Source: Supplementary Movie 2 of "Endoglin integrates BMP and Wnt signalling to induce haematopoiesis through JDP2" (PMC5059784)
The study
The authors use differentiating mouse embryonic stem (ES) cells, mouse embryos and zebrafish to ask how the receptor endoglin (Eng) affects the choice of early mesoderm between blood and heart fates.

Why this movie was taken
It is one of three movies testing the cardiac potential of cell fractions from day 3 embryoid bodies of a Brachyury-GFP reporter ES line, sorted by Eng and Flk-1. This one is labelled "Unsorted", the comparison group not separated into those fractions. Cells were reaggregated for 24 h, then plated as a monolayer on OP9 stromal cells (per the caption) for 5 days with the Wnt inhibitor IWR-1 or the vehicle DMSO; which of the two is shown here is not stated, though IWR-1 is likely. Single panel, apparently transmitted light; no fluorescent marker is described for the movie, and the colours are not said to report anything. Frame interval, duration and scale are not given.

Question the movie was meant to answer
Is there any spontaneous contraction in this culture, and if so, where and how regular is it?

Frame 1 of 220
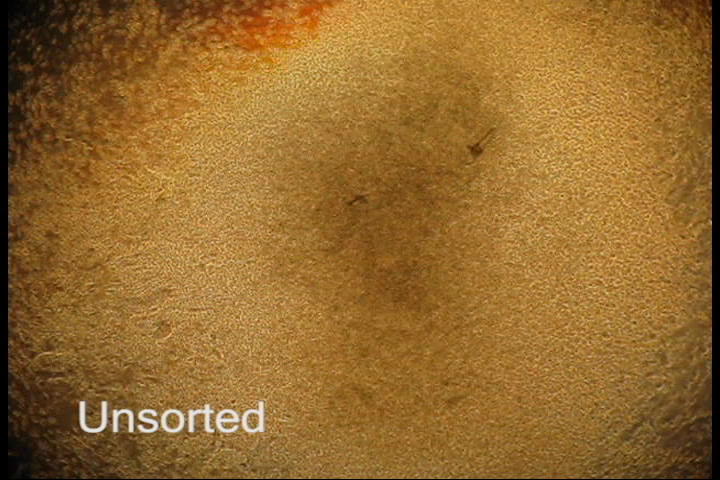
The culture is a mixed population of mesoderm descendants, possibly including immature cardiomyocytes, growing with OP9 stromal cells. Day 3 embryoid bodies contain early mesoderm that can still become blood, endothelium or heart, and in other work BMP and Wnt signals help steer that choice. Wnt promotes mesoderm formation early, but its canonical branch must later fall for heart cells to form efficiently (PMC2886114). IWR-1 blocks tankyrase and so stabilises Axin, which lowers active β-catenin (PMC5564614) and should favour the cardiac route. Because these cells were not separated by Eng and Flk-1, any cardiac progenitors share the dish with other lineages, and the movie asks whether enough of them matured and connected to beat.

Young cardiomyocytes fire spontaneously through membrane pacemaker currents and calcium cycling from internal stores. Each calcium rise drives sarcomere shortening, and gap junctions can spread the beat, so a coupled patch would tug rhythmically on its neighbours.

Here the cells form a nearly continuous, finely grained sheet, with no distinct beating cluster or muscle strand identifiable by shape. The diffuse darker central zone may be thicker, piled-up cells, though uneven illumination could also produce it. A single frame cannot distinguish resting from contracting tissue, so the sheet's contractile state is still unknown.

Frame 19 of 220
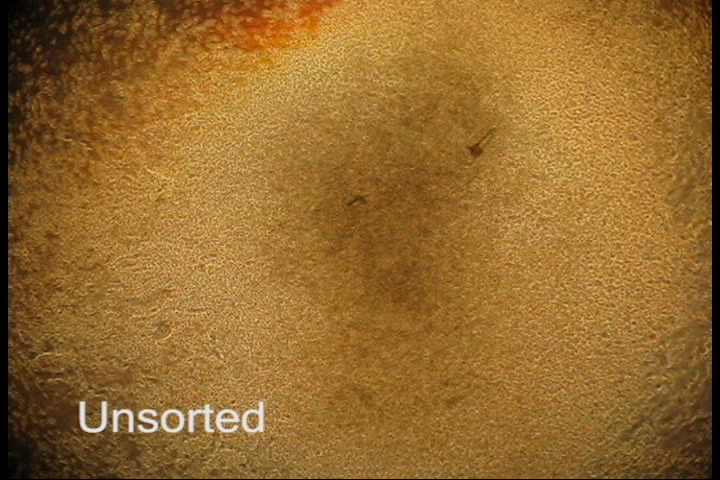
The sheet shows no beat over this interval. Cells along the darker flank and in the neighbouring finely grained area keep their spacing, with no patch shortening, pulling on its surroundings and then relaxing. From about frame 15 the whole layer begins to slide very slightly, all parts together, which is movement of the dish or camera rather than cells pulling on each other.

This leaves several possibilities. The cells in view may be mostly stromal or non-cardiac mesoderm derivatives, or any cardiomyocytes may be too few, too immature or too poorly coupled to move the layer. A slow pacemaker could also still be between beats. Stillness here therefore does not show that cardiac cells are absent. It argues only against strong, frequent beating during this stretch.

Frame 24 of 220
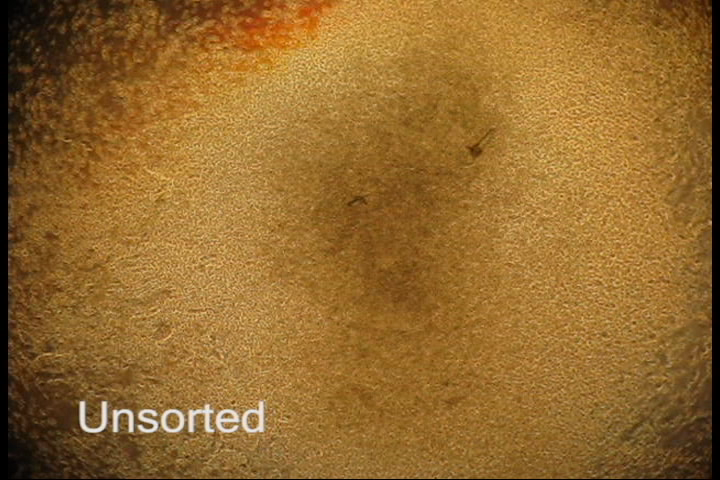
The sheet still shows no contraction. The cells along the darker flank shift slightly, but the shift shrinks steadily toward the opposite side of the field, so the whole layer is turning as one piece by roughly a tenth of a degree. Individual cells keep their spacing, and no group draws together and then relaxes. A muscle patch would move its neighbours toward a focus and then release them, whereas a rigid turn of the whole view probably comes from handling of the dish or camera.

This stretch covers only five frame steps at an unknown rate, so it adds little to the case against beating. Coupled cardiomyocytes could simply be in the diastolic interval, when calcium has been pumped back into stores and the pacemaker currents are slowly depolarising the membrane. The flank's darkness may owe as much to shading at the edge of the field as to crowded cells, so it is not a reason in itself to expect muscle there.

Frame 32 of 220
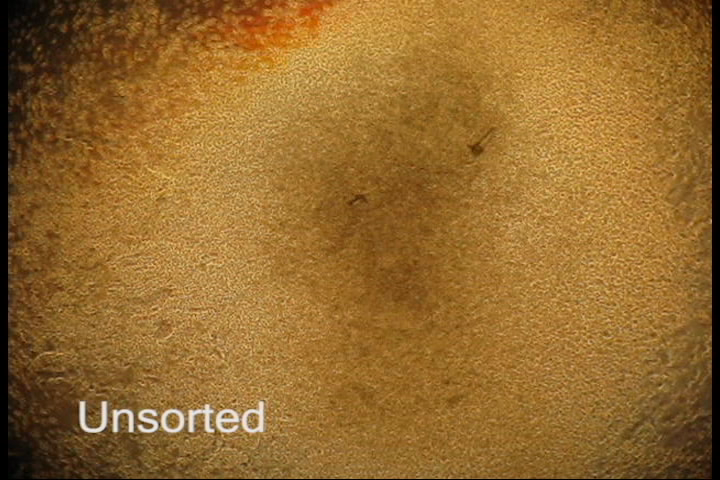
The sheet makes no contraction, although the whole layer moves. From about frame 26 every cell, the fine strands by the darker flank and the specks over the central zone slide in one direction by a fraction of the grain's spacing, fastest between frames 31 and 32. The spacing between cells does not change during the slide. The softer outlines at the darker flank in the last frame coincide with that fastest step, so they fit movement of the view better than cells thickening as they shorten.

Shortening cardiomyocytes would draw cells toward a focus while more distant parts of the layer stayed put or lagged behind. Here the parts far from the flank move as much as those beside it, and at the same moment. A shift of the dish or camera explains that, and leaves no sign of working muscle so far. The tissue beneath the slide is either resting or passive.

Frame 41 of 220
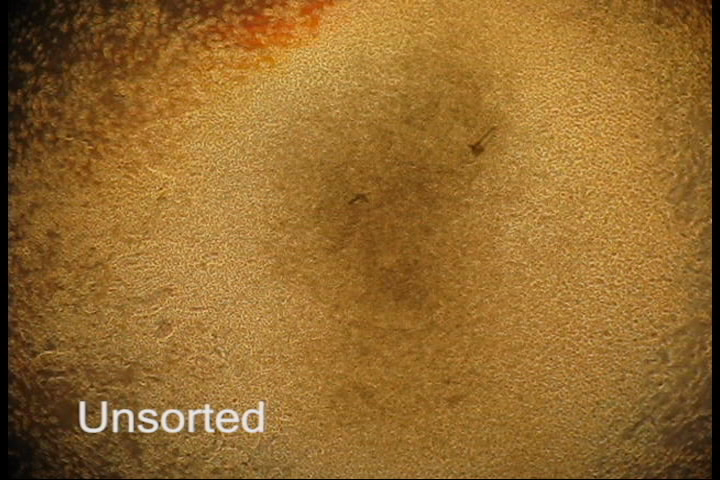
The sheet did not contract, and the slide of the last interval is dying away. The whole layer drifts a little further and turns slightly back over these frames, with the cells and short strands beside the darker flank keeping their spacing throughout. A calcium-driven contraction should move attached neighbours toward one site and then let them recoil, but the small remaining movement is shared by the entire field.

The flank therefore still gives no evidence of working muscle. Its cells may be stromal or non-cardiac, or cardiomyocytes there may be silent, or too weak to deform the layer they are attached to. A long pause between beats also remains possible, since the time covered is unknown.

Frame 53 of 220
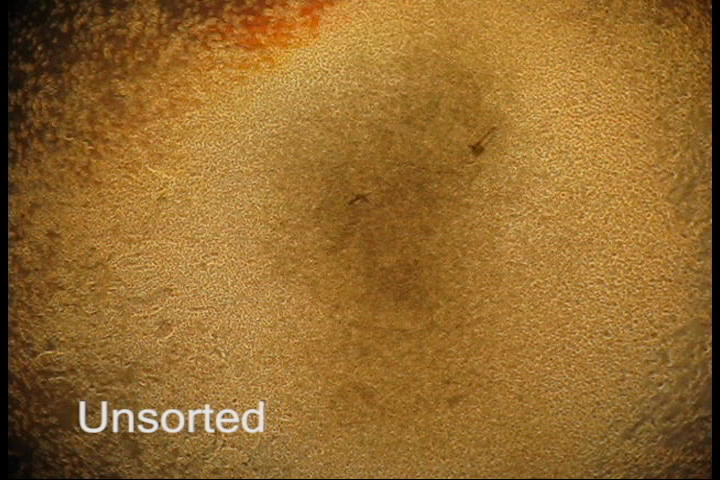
The sheet again completes no contraction. The whole layer settles into its final position over the first several frames, moving as one piece, and then holds still. The cells along the darker flank and the finely grained cells next to it keep their spacing throughout. In the last frame the outlines soften slightly in some places and sharpen in others, without any cells gathering toward a focus, so this is image fluctuation and not a weak beat.

If cardiomyocytes are present here, they are probably quiescent, or too sparse and poorly coupled for their sarcomeres to deform the attached stromal layer. Unsorted mesoderm could produce that outcome by diluting cardiac cells among other lineages, but this movie cannot identify cell types. A long pause between beats also remains possible.

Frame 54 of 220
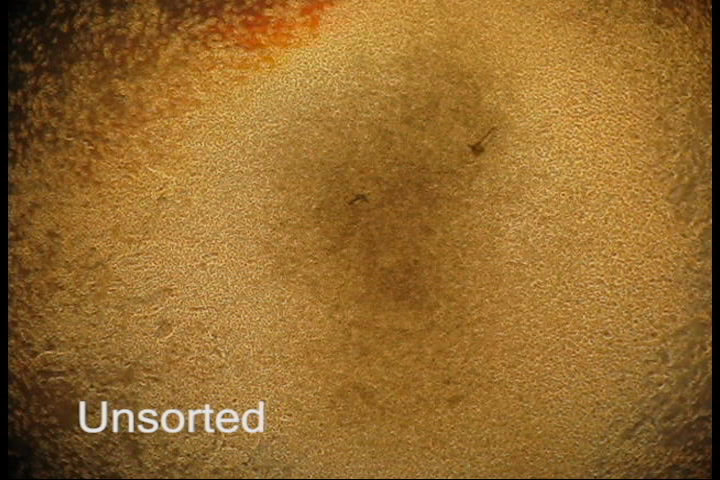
The sheet made no contraction over this single frame step. The cells and the strands at the darker edge kept their places and spacing, and nothing recoiled outward as a relaxing muscle patch should let its neighbours do. The fine outlines sharpened a little in places and softened in others, by amounts that vary just as much between any neighbouring frames, so they say nothing about cells thickening or lengthening.

One step is too short to say anything about rhythm. Any cardiomyocytes present could be between calcium transients, or too few and poorly coupled to move the stromal layer, and the movie cannot yet separate these possibilities from a lack of cardiac cells in this field.

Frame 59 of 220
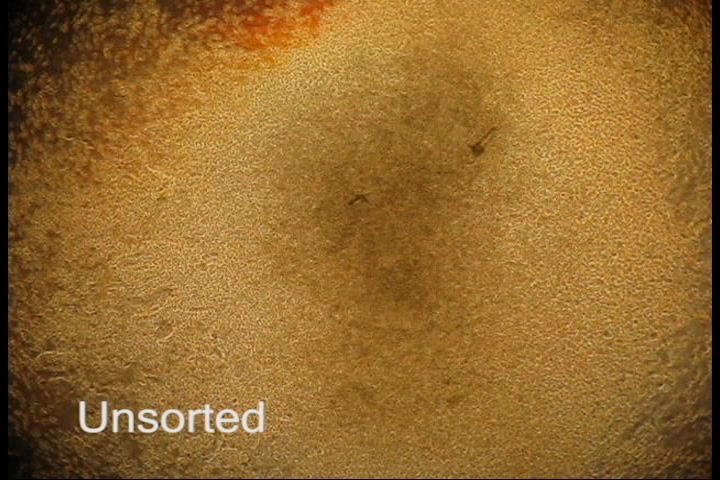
The sheet stayed mechanically quiet over these five frame steps. The rounded, raised-looking cells at the darker margin and the finely grained cells beside them keep their places and spacing, and the darker central zone holds its outline. The small changes in grain come and go between neighbouring frames with no common direction, so no group of cells is shortening and pulling on its neighbours.

Cells within a continuous layer usually transmit some pull to those attached to them, so the stillness on both sides of the margin argues against a strong beat there during this stretch. A weak twitch in a few isolated cardiomyocytes could still be absorbed by the surrounding stroma, and a slow pacemaker could still be between beats.

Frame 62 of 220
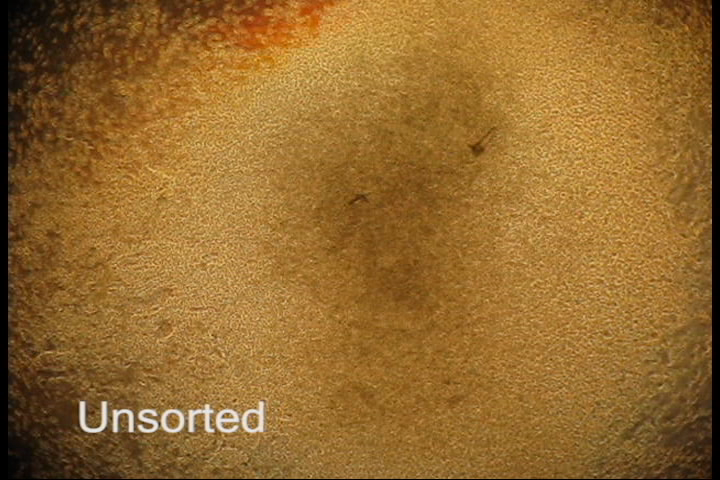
The sheet still makes no visible contraction. In the finely grained cells and the ridged, darker tissue at their edge, individual cells and the folds beside them stay in place across all three frame steps. Only the fine grain flickers, with no shared direction. The darker central zone also keeps its outline, so no pull from a distant focus seems to be reaching it.

The ridged tissue is probably piled-up or folded cells, and such relief need not mean muscle. If it contained well-coupled cardiomyocytes, a shared calcium rise should draw the ridges together and drag the attached grain with them. Three steps at an unknown rate could easily fall between beats, so this interval adds little evidence about whether the culture contains cardiac cells.

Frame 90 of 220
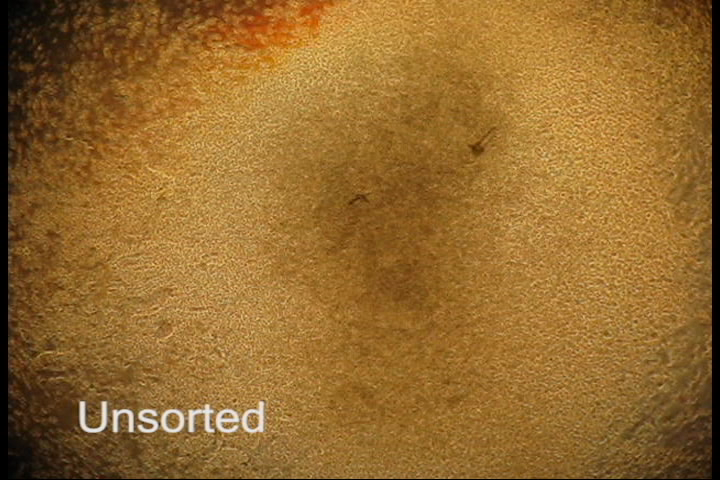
The sheet still completes no contraction across these 28 frame steps, the longest stretch so far. The finely grained cells, the ridged tissue at their edge and the darker central zone all keep their spacing in every frame. The grain flickers without a shared direction, so no patch pulls its neighbours inward and releases them.

Strong, sustained beating in a coupled muscle patch at an ordinary pace would have shown as a recurring local tug here, so this weakens the idea of frequent contraction. A twitch too small to move the layer could still be present.

The cells also show no net migration or rearrangement. Crawling stromal or mesodermal cells usually take many minutes to hours to change places, so the recording probably covers only a short real time. A slow or intermittent pacemaker therefore remains possible, as do too few, immature or poorly coupled cardiomyocytes.

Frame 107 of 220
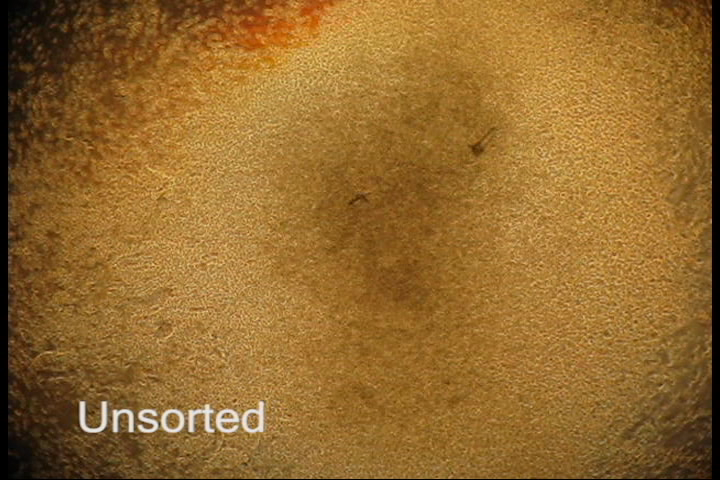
The sheet again makes no visible contraction. The finely grained cells and the folds of the ridged tissue beside them keep their spacing across all 17 frame steps, and the slight softening and sharpening of their outlines has no inward pull or recoil. The thicker-looking central zone also holds its shape.

Nearly half the recording has now passed without a recognisable beat, which makes a large, well-coupled and regularly paced muscle patch in this field less likely. A plausible explanation is that unsorted mesoderm yielded too few cardiomyocytes in one place to form an electrically connected group, so any that fire would work alone against a passive stromal layer. That is a guess, since nothing here marks cell type or calcium. Rare beats, or twitches too small to see at this magnification, remain possible.

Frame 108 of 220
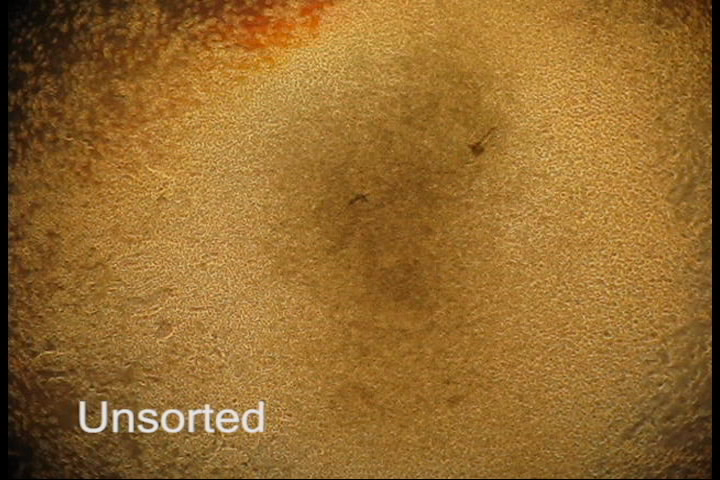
The sheet made no contraction over this single frame step. The rounded cell beside the ridged tissue, the curved edge near the darker margin and the strands between them all keep their places and spacing, so no muscle is pulling on them or letting them recoil.

The fine outlines become slightly crisper over some of the layer and slightly softer elsewhere, including part of the darker flank. A conducted beat should move cells around a focus and take some time to spread and relax. Patchy changes in crispness without displacement, no larger than those between other neighbouring frames, fit image flicker and give no hint of a rhythm.

One step adds almost nothing about cell fate. Any cardiomyocytes here could be resting, or too sparse and weakly coupled to deform the stromal layer.

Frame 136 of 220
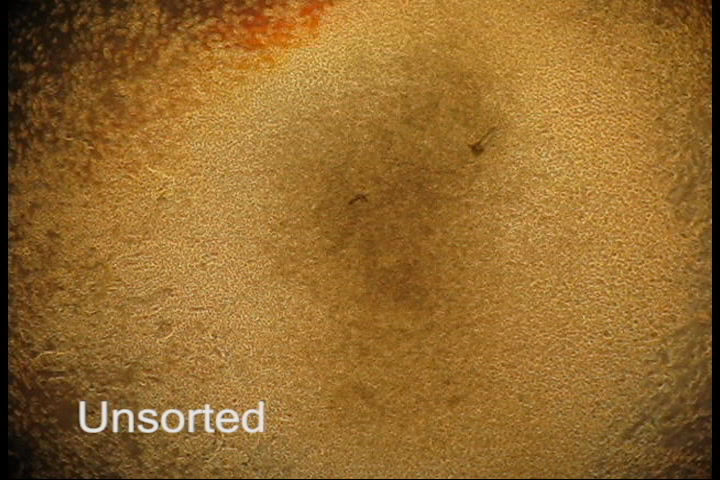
The sheet stays mechanically quiet across these 28 frame steps, with no group of cells shortening and then releasing its neighbours. The strands beside the darker flank, the finely grained cells around them and the edge of the flank itself keep their spacing in every frame. The small specks over the darker central zone stay put as well, but they may be debris not attached to the cells, so the case rests on the cells and strands. The fine grain flickers without displacing anything.

Muscle tension would have to move something attached to it, so a strong, regularly paced muscle patch in this field is now less likely still. Any cardiomyocytes present are probably too few, immature or poorly coupled to deform the stromal layer, though twitches too small to move it could be missed.

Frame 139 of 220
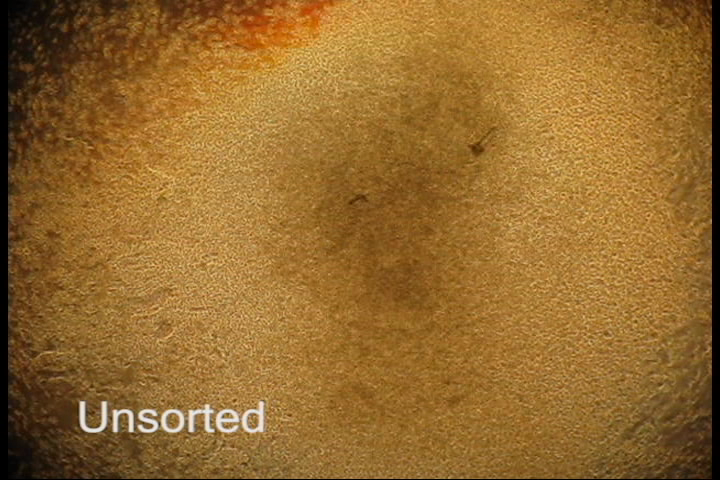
The sheet made no contraction over these three frame steps. Beside the darker flank, the bright strand, the small cells around it and the rippled layer nearby keep their spacing. Their fine outlines vary only as much as between any neighbouring frames, with no pull toward a focus and no recoil. Coupled cardiomyocytes firing here should have dragged that strand along with their shared calcium rise, so this patch was at rest or has no working muscle. Three steps could easily fall within one diastolic pause, so the interval barely changes the odds.

The case against strong, regular beating still rests on the cells and strands keeping their spacing, and very small twitches remain possible.

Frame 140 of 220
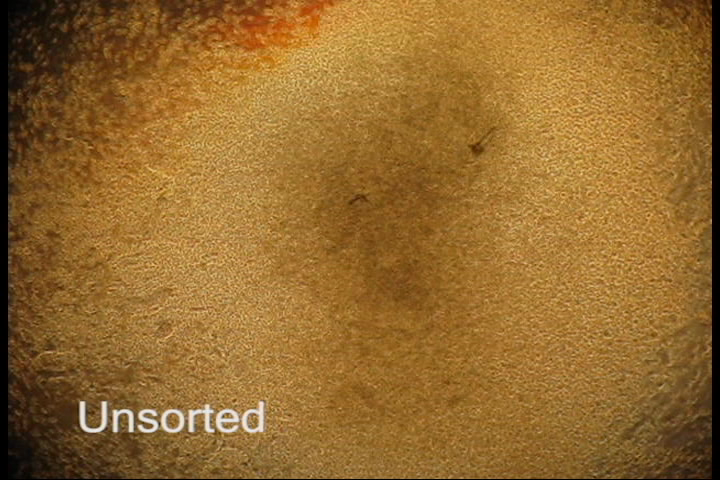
The sheet made no contraction over this single frame step. Along the darker flank, the bright strand, the short fibre-like edge nearer the margin and the rippled layer below them keep their places and spacing. Any muscle shortening here was therefore too weak to move the cells attached to it.

The grain looks slightly crisper at parts of the flank but slightly softer over most of the layer, with no shared direction. A beat, regular or irregular, would have to pull on something, so this patchy flicker is not a pacemaker signal.

The cells here are therefore at rest or non-contractile. One step cannot tell a diastolic pause from too few, immature or poorly coupled cardiomyocytes.

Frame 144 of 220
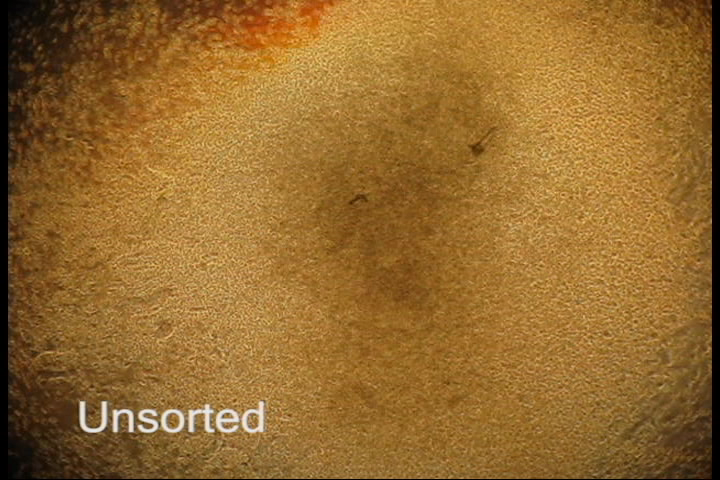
The sheet made no contraction over these four frame steps. In the ridged tissue at the margin, the folds, a small bright cell-like body and the short edge beside them all keep their places, as do the finely grained cells next to it. Outlines in the ridged tissue soften a little by the last frame while much of the rest of the layer does not, and nothing is pulled toward a focus.

Cardiomyocytes shortening within these folds would be expected to change the spacing between ridges and drag the attached cells with them. The ridged tissue is therefore either resting or passive, and its relief more likely comes from piled-up cells than from active muscle, though nothing here marks cell type. So short a stretch could fall within one pause between beats, so it leaves the overall case against strong, regular beating essentially unchanged.

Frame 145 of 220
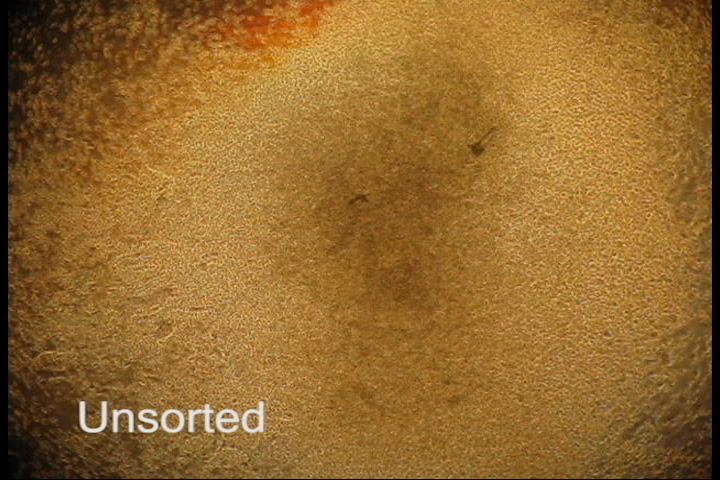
The sheet made no contraction over this single frame step. The ridged tissue at the margin keeps its folds, and the small notch at its border and the dark pits in the adjoining finely grained cells hold their spacing. Cardiomyocytes shortening in or beneath this area should have drawn those landmarks together, so the cells here are either resting or passive.

Only fine texture changes. The outlines of the ridged tissue regain their crispness while much of the remaining layer softens slightly, and nothing moves, which fits video compression better than cells thickening or relaxing.

One step could still fall within a diastolic pause, or miss a twitch in a few isolated cardiomyocytes held by the stroma. The evidence against strong, regular beating is therefore essentially unchanged, and it says nothing about whether silent cardiac cells are present.

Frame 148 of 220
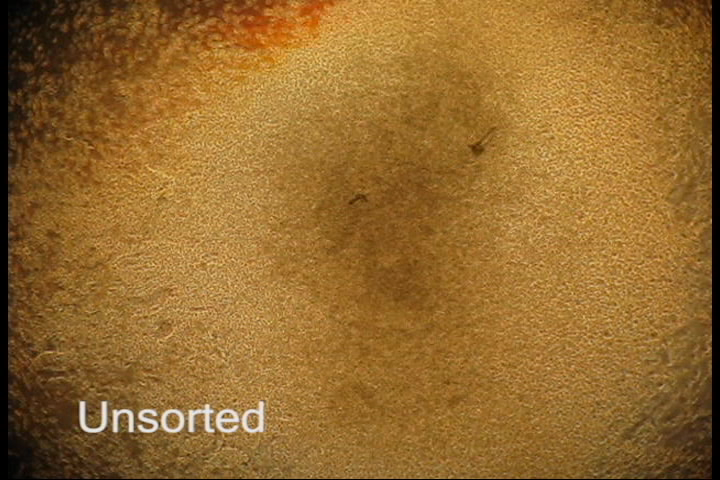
The sheet made no visible contraction over these three frame steps. At the margin, the folds, the small notch in their border and the bright cell-like body keep their spacing, as do the pitted, finely grained cells beside them. Any offsets between frames are no larger than the flicker of the grain and do not build toward a focus or recoil. The thicker-looking central zone also holds its outline.

The cells here are therefore resting or passive. Any calcium transients in scattered cardiomyocytes produced too little force to deform the layer visibly, and this unlabelled movie cannot show whether such transients occurred. So few steps could fall within one diastolic pause, so the evidence still weighs only against strong, frequent beating in this field, not against the presence of silent or weakly coupled cardiac cells.

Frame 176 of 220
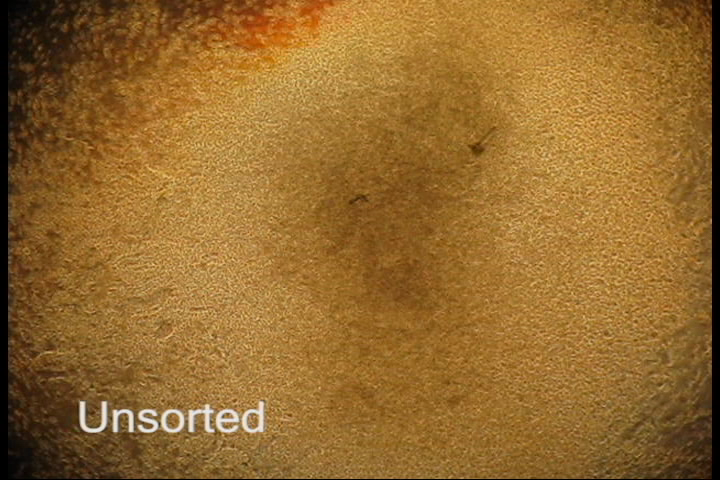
The sheet made no contraction across these 28 frame steps. The ridged tissue at the margin keeps its folds, the small bright body within it and its border, and the pitted, finely grained cells beside it hold their spacing in every frame. The grain flickers without any pull toward a focus or recoil.

About four fifths of the recording has now passed. If it was filmed near ordinary video rate, which is a guess, that is only about six or seven seconds. In other work, beating areas in mouse ES-derived embryoid bodies contracted about 50 to 70 times a minute (PMC5744947), so a coupled patch at that pace should have fired several times and been caught mid-shortening. The stillness therefore fits cells without organised contractile activity in this field better than one long diastolic pause. Intermittent pacemakers, which rest for many seconds between bursts, and scattered cardiomyocytes too weak to move the stroma still cannot be excluded.

